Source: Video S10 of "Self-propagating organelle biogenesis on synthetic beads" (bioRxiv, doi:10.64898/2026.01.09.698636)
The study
The authors inject synthetic streptavidin beads (1 µm), coated with nanobodies that capture one chosen tagged centrosome protein, into living early Drosophila embryos. At this stage the embryo is a syncytium whose nuclei and centrosomes go through rapid, near-synchronous cycles. The authors compare the beads with the embryo's own centrosomes.

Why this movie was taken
It belongs to a series testing individual centriole assembly proteins one at a time. Here anti-GFP-nanobody beads were injected into an embryo expressing Ana2-GFP (green; Ana2/STIL is a centriole assembly protein) from the ubiquitin promoter, and Jupiter-mCherry (magenta, microtubules). Beads were pulled to the embryo cortex with a magnet. Single panel, spinning-disk confocal; the methods describe maximum-intensity projections of 41 sections 0.5 µm apart. The black asterisk stays at the centre of the view, on one bead. The clock (min:s) runs from 00:00, about 15-30 min after injection, to 18:30, about 30 s per frame. Scale bar 5 µm.

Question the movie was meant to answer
How do beads carrying Ana2-GFP, and the microtubule and Ana2-GFP signals on and around them, behave over time in the embryo?

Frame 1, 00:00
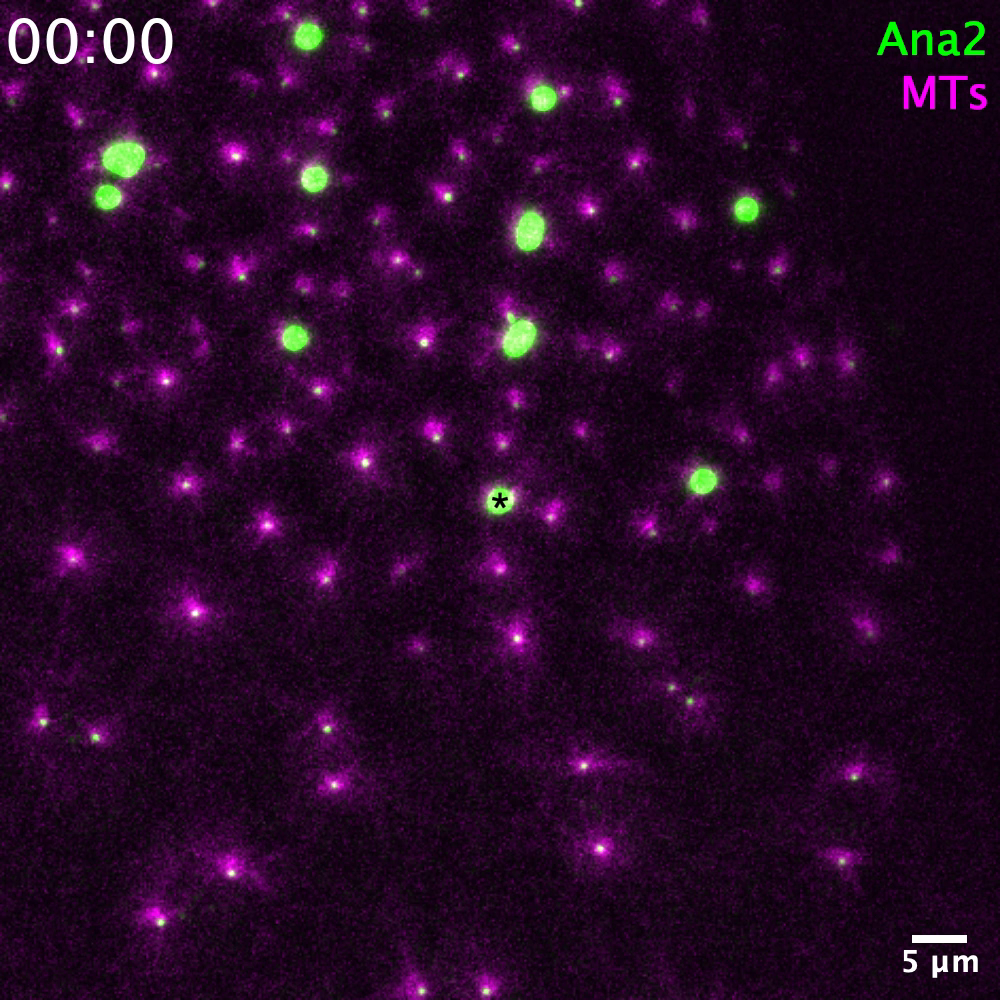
The early fly embryo is a syncytium: nuclei share one cytoplasm, and their centrosomes duplicate and divide with the cell cycle. At each centrosome, centrioles recruit pericentriolar material that nucleates microtubules. Ana2/STIL normally works with Plk4 and Sas-6 to build the cartwheel of a new centriole. It is not itself regarded as the main microtubule organiser, but particles of overexpressed Sas-6 and Ana2 nucleate microtubules in fly eggs without being true centrioles (PMC7328145). The experiment asks whether concentrating Ana2 on an inert surface is enough to start centriole assembly or microtubule organisation.

The beads are already heavily loaded with Ana2-GFP, so bright that they look wider than 1 µm; the larger oval bodies are probably clumped beads. Most carry a modest, uneven Jupiter-mCherry halo, so their surfaces organise some microtubules, though less than the centrosomes around them with far less Ana2. No bipolar spindles are visible, which suggests an interphase-like state.

Among the beads crowd dozens of small asters, each with an Ana2 focus and no obvious nucleus; farther away asters lie in pairs. The crowded ones, called free centrosomes here, are probably centrosome-like particles made by the beads since injection: beads carrying Plk4 or Polo in the same study sit among ordinary nuclei without such a crowd. Centrosomes lost from damaged nuclei could add to them. One bead cluster has a small Ana2-positive protrusion with an aster at its tip, perhaps one in the making.

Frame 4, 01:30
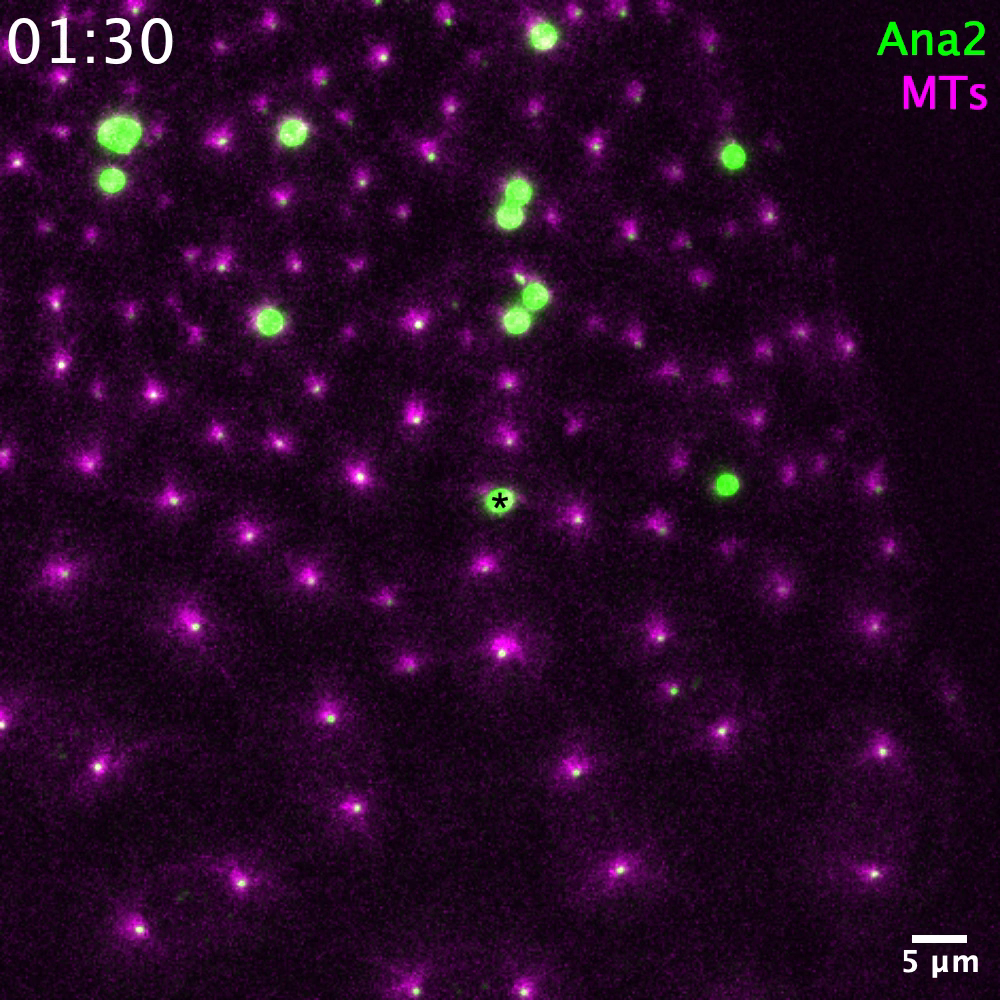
Away from the beads, the embryo's centrosomes are separating in pairs, as expected when sister centrosomes move to opposite sides of a nucleus before spindle assembly. Several pairs, each with an Ana2 focus in its aster, go from about 5-8 µm apart to about 9-11 µm in 90 s, and a closer pair from about 2 to 6 µm. In other fly embryos, dynein on the actin cortex and actomyosin contraction pull the asters outward at this stage (PMC3069073). With no spindles visible, the cycle is probably in interphase or nearing mitosis, and the cytoplasm still supports normal centrosome behaviour.

The Ana2 beads keep their modest Jupiter halos, about as strong as at the start. One clump appears to shed a small aster: it touches the clump at 00:00, with little detectable Ana2, and lies clear of it, nearly 4 µm from the bead centre, by 01:30. Two of the oval bodies now resolve into bead doublets, which supports clumping; the beads have moved apart or tilted into view.

The small Ana2-positive protrusion on the other doublet separates from the bead by a thin gap, becoming a distinct elongated body with its aster at the far end. That looks more like a structure budding from the bead than a passing centrosome, though it could still be one held there.

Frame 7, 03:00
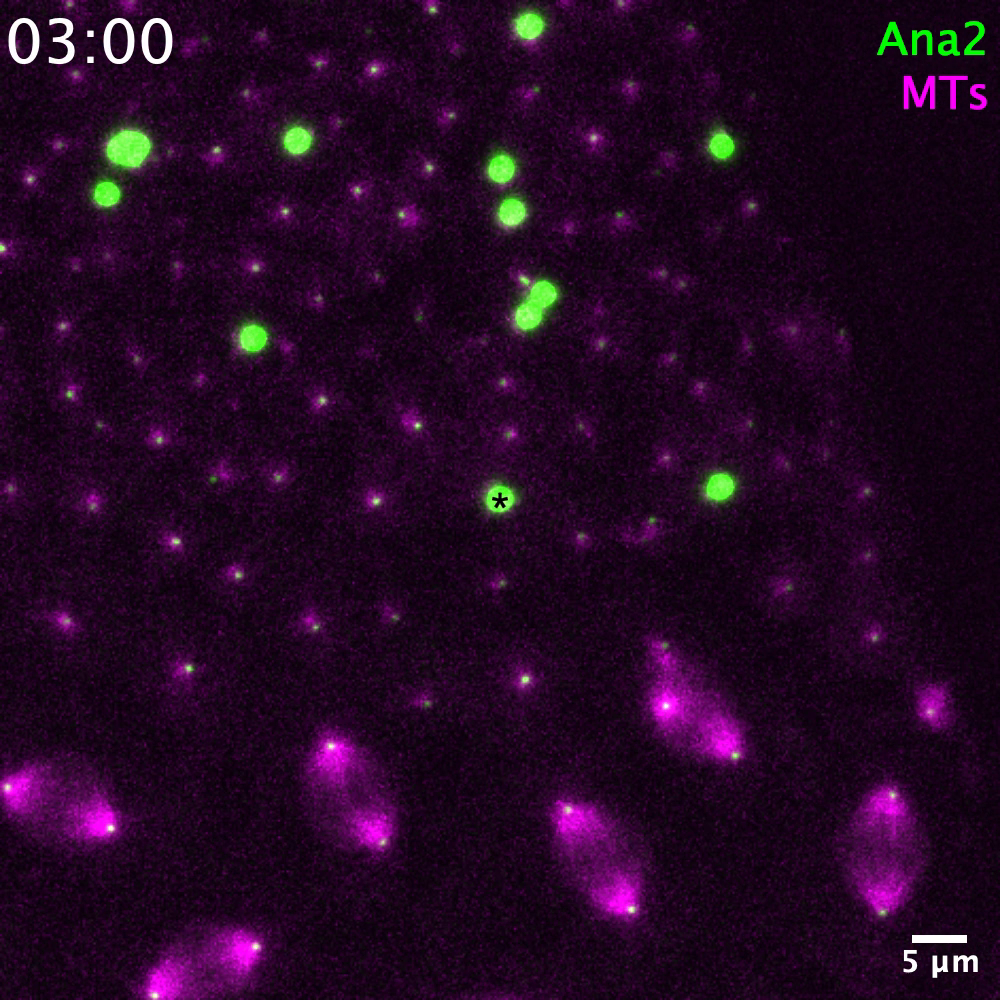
The embryo has entered mitosis. Where centrosome pairs flank nuclei, faint Jupiter signal first fills the space between them, then the poles brighten by 02:30, and by 03:00 there are bipolar spindles about 10-11 µm long, with Ana2 foci at their poles. Tubulin probably entered as the nuclear envelopes became permeable, with chromatin-derived Ran-GTP promoting assembly.

The crowded centrosomes among the beads respond oppositely: their asters lose more than half their Jupiter signal while most Ana2 foci persist, and no spindles form there. This strongly suggests they lack nuclei. High Cdk1 activity probably makes their microtubules shorter-lived, and spindles may compete for tubulin. One spindle has microtubules reaching an extra Ana2 focus, probably a captured free centrosome.

The Ana2 beads remain bright, but their Jupiter halos fall by about half over the same 90 s. Their microtubules therefore obey the same mitotic switch as the free centrosomes. One doublet separates to about 4 µm, while the small Ana2 body stays beside the other.

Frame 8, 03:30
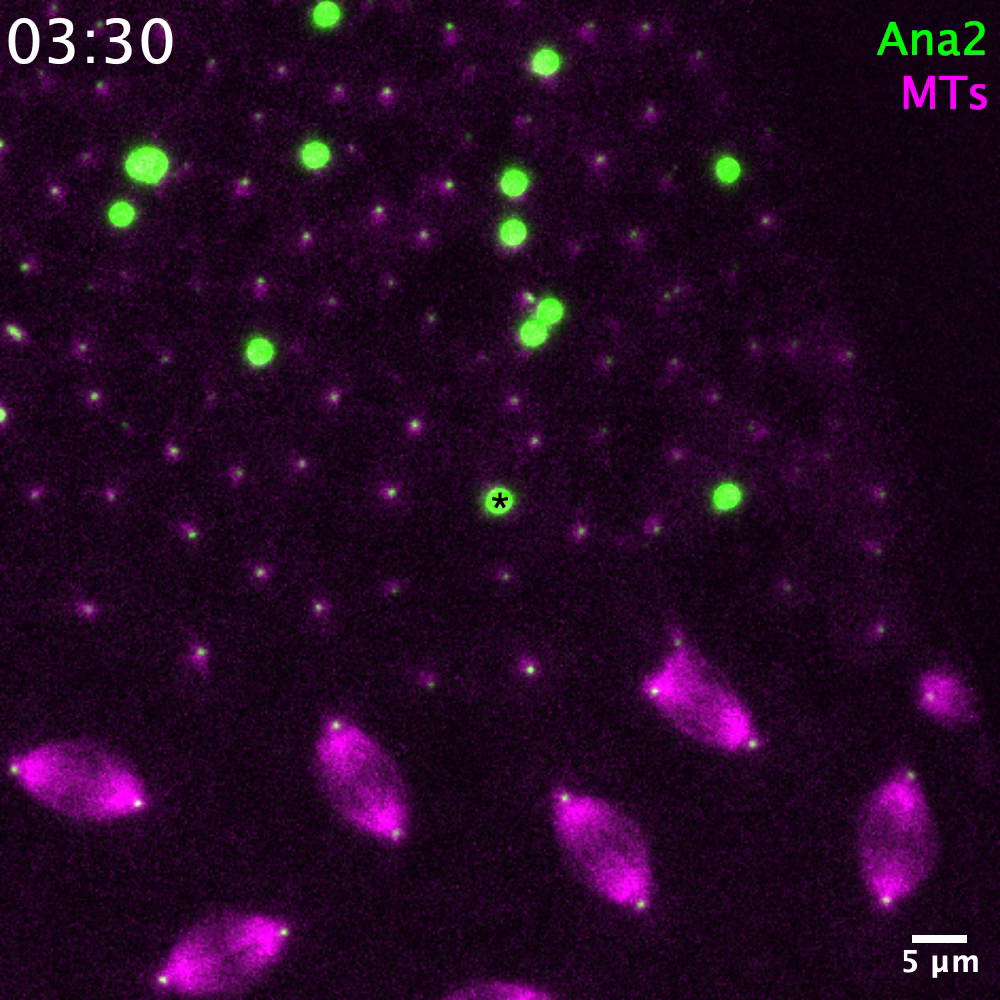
The nuclear spindles are maturing from prometaphase toward metaphase. Jupiter-mCherry, previously concentrated at the poles, now fills much of each spindle body, while the Ana2-marked poles move from about 10-11 to 11.5-12 µm apart. Chromatin-driven and augmin-dependent microtubule amplification probably fills in the middle, with kinesin-5 sliding pushing the poles outward; neither is seen directly.

The spindle with the extra Ana2 focus lengthens faster, from about 8 to 10 µm. Its microtubules now form a point toward that focus, so the link has lasted and may be becoming a third pole.

The free centrosomes among the beads keep their Ana2 foci and small, weak asters, still without spindles. The Ana2 beads stay bright and gain no asters, so the surge in spindle assembly has not activated their surfaces. The small Ana2 body remains beside its doublet. A similar elongated body appears at the edge of view with no bead touching it, so such bodies need not be bead-attached.

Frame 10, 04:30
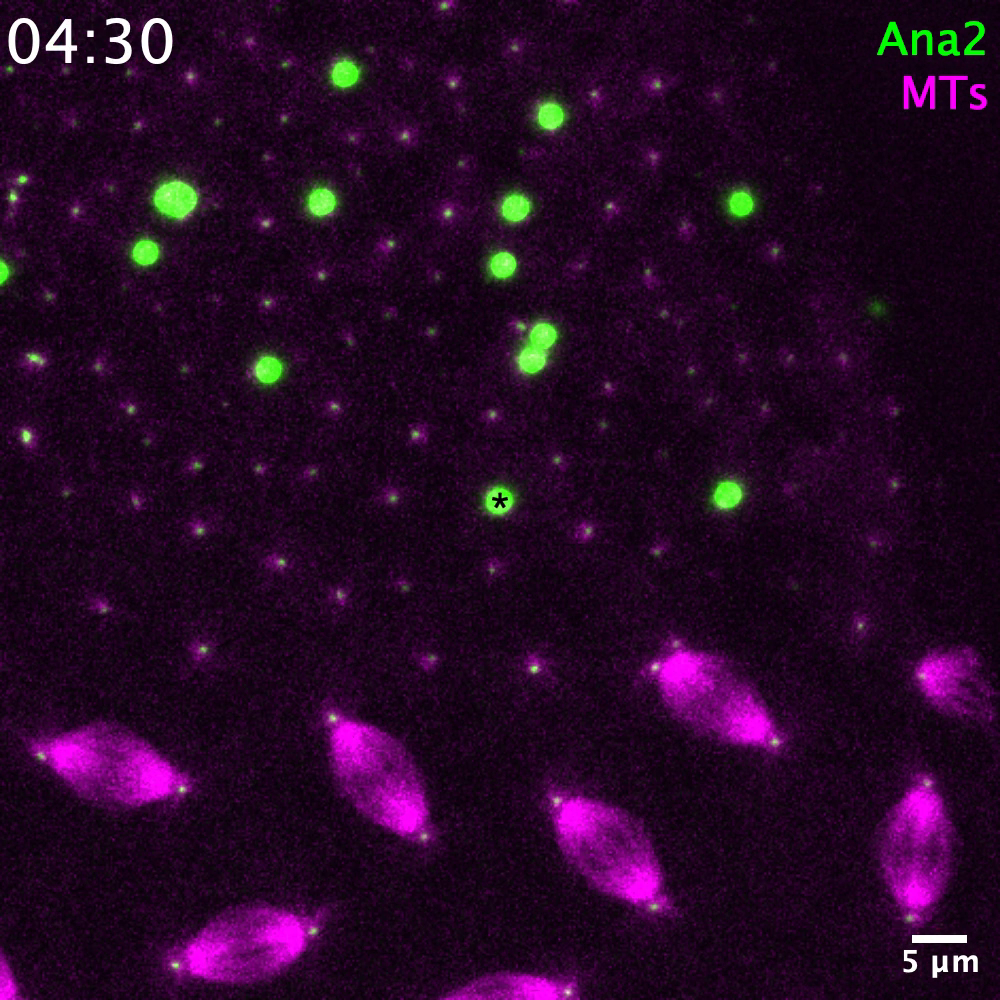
The nuclear spindles are tightening into what is probably metaphase. Their poles move from about 10-12 to 12-13.5 µm apart as their bodies narrow and Jupiter-mCherry resolves into streaks, probably bundled microtubules. Continuous signal across the middle argues against late anaphase, although chromosomes are unlabelled. Ana2 foci now sit slightly beyond the main spindle body, joined to it by faint microtubules.

The spindle with the extra Ana2 focus has corrected its shape: that focus goes from about 5 to 3 µm from the nearest pole and its microtubule cone collapses. This counters my third-pole suggestion; minus-end motors such as dynein or kinesin-14/Ncd, which cluster poles elsewhere, may be drawing it in.

Beads and free centrosomes drift together toward the spindle zone, moving farther when they start farther away. This suggests cytoplasmic flow or compression rather than bead-driven transport. The Ana2 beads stay bright without asters, and the free centrosomes keep weak ones. The small Ana2 body remains beside its doublet but is dimmer, with no sign of growth.

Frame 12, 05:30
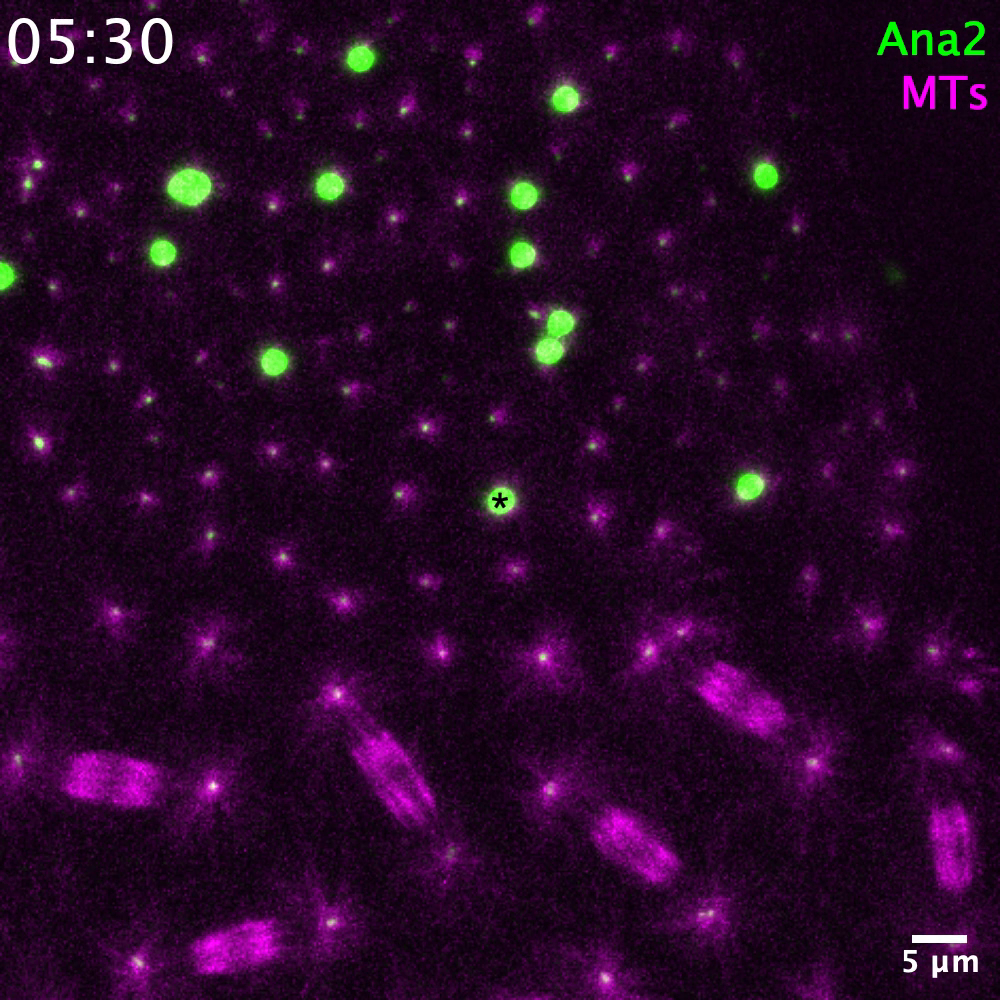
The nuclei have passed through anaphase and are leaving mitosis. By 05:00 each spindle stretches and its middle dims, and the poles move from about 13 to 15 µm apart, then 18 µm by 05:30. By then the pole-side microtubules have disappeared, leaving a barrel of Jupiter-marked bundles, probably the central spindle, between detached Ana2-marked centrosomes. Cyclin destruction has probably lowered Cdk1 activity, allowing kinesin-5-like sliding to extend the spindle and astral microtubules to lengthen. The captured Ana2 focus remains beside its pole with its own aster, so that daughter may inherit an extra centrosome.

Free centrosomes regrow asters too, without nuclei, most strongly near the spindles. They share the cytoplasmic cycle; the gradient could reflect released tubulin or a wave of mitotic exit.

The Ana2 beads, which lie mostly farther from the spindles, still have Jupiter halos near their mitotic low. They have not yet responded, as expected if exit reaches their region later. They now begin to spread apart, by one to a few micrometres, reversing the earlier compression and supporting bulk flow. The small Ana2 body stays beside its doublet.

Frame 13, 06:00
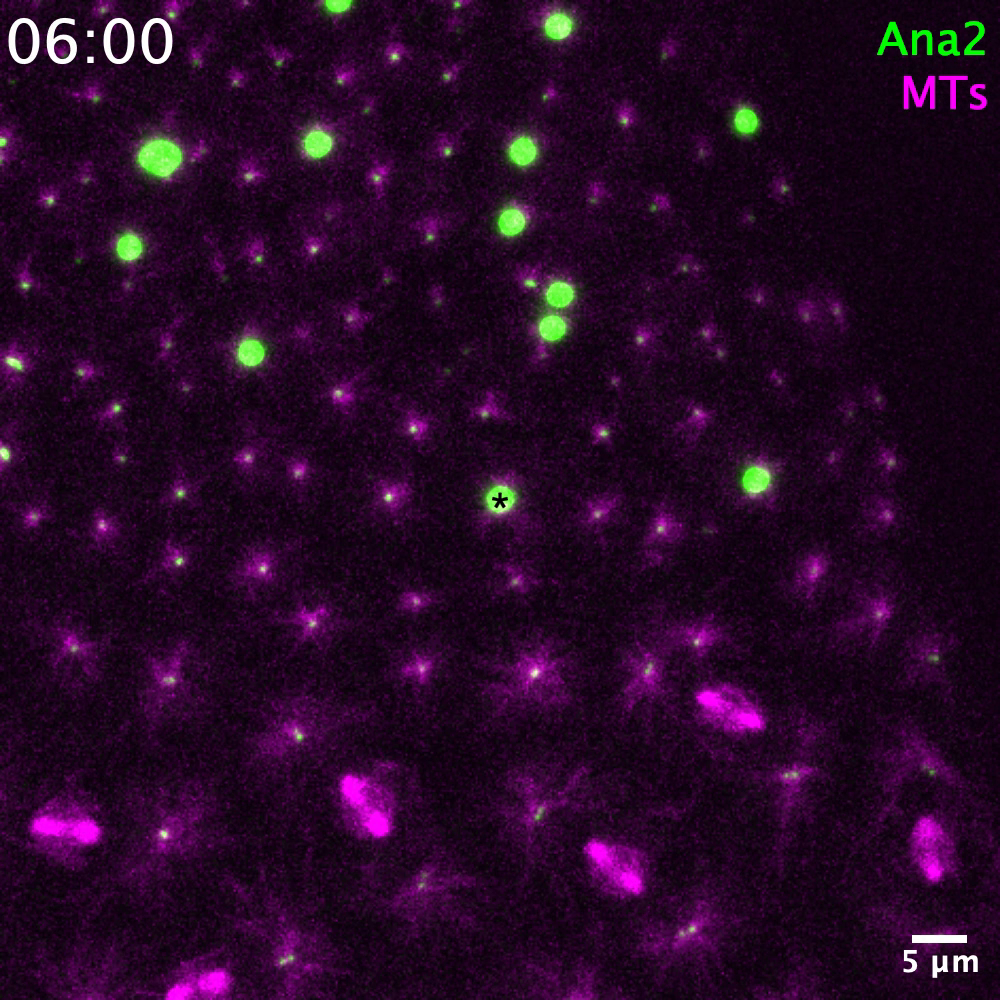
The nuclei are moving from anaphase into telophase. Their central spindles condense within 30 s from barrels about 8-9 µm long into brighter, narrower bars about 6-7 µm long, with two intense Jupiter lobes flanking a dimmer middle. Probably Feo/PRC1 and the Pavarotti kinesin-6 complex are packing antiparallel microtubules into midbody-like bundles, as in other dividing fly cells. Elongation has stopped: the pole asters stay about 16-18 µm apart.

Ana2 foci at several poles now resolve into close pairs while the asters spread wider. The centrioles are probably disengaging and beginning to separate for the next cycle. The captured centrosome and its neighbouring pole move from about 3.5 to 5 µm apart, perhaps as their growing asters push.

Free centrosomes near the spindles enlarge their asters further, and the Ana2 beads now respond too: their Jupiter halos roughly double within 30 s, most strongly around the reference bead. The bead surfaces therefore organise microtubules again on mitotic exit, as free centrosomes do. Beads, centrosomes and spindles all spread outward from the reference bead, by up to about 5 µm, extending the bulk flow. The small Ana2 body remains near its doublet with some Jupiter signal.

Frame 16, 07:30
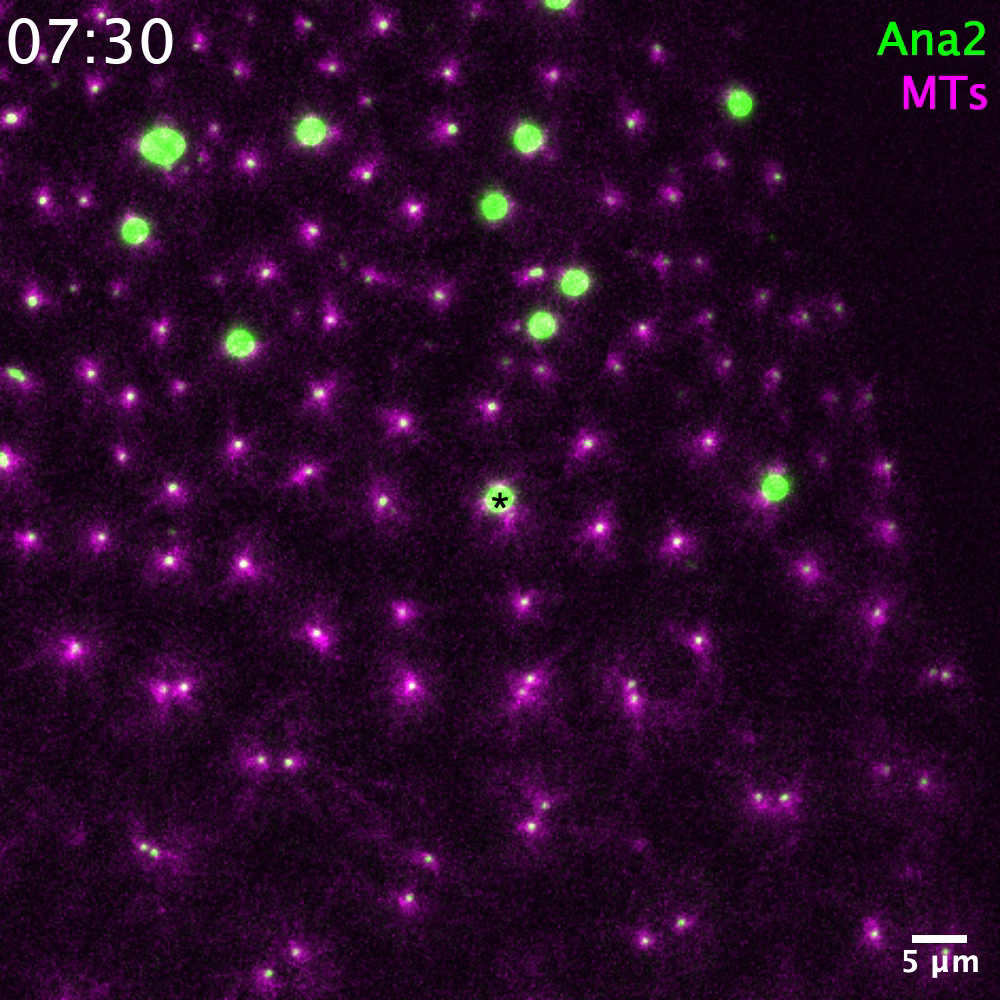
The nuclei have left mitosis and the next centrosome cycle is beginning. The central spindles persist at 06:30, fade sharply by 07:00 and are gone by 07:30, probably as their bundles disassemble. Their pole centrosomes have split into Ana2-marked sisters, now mostly 2.5-4 µm apart, while the broad astral haloes shrink to compact asters, as expected on entering interphase.

The captured centrosome and the split neighbouring pole now flank a dark round space edged by microtubules. This is probably a re-forming daughter nucleus excluding tubulin, and it has inherited three Ana2 foci.

Some free centrosomes near the former spindles also split, so this step needs no attached nucleus. Farther away most stay single, but their Ana2 foci and asters brighten, perhaps through fresh recruitment for cartwheel growth.

The Ana2 beads hold their recovered Jupiter halos. Around the reference bead the halo is lopsided and as strong as that of free centrosomes, with a bright point at one edge by 07:00: the bead surface is organising microtubules and perhaps assembling a particle. A small Ana2 focus beside one bead of the separating doublet moves from about 2.5 to 4 µm from its centre and gains a brighter aster, as if released. The small elongated Ana2 body nearby has a clear aster, favouring a centrosome-like structure.

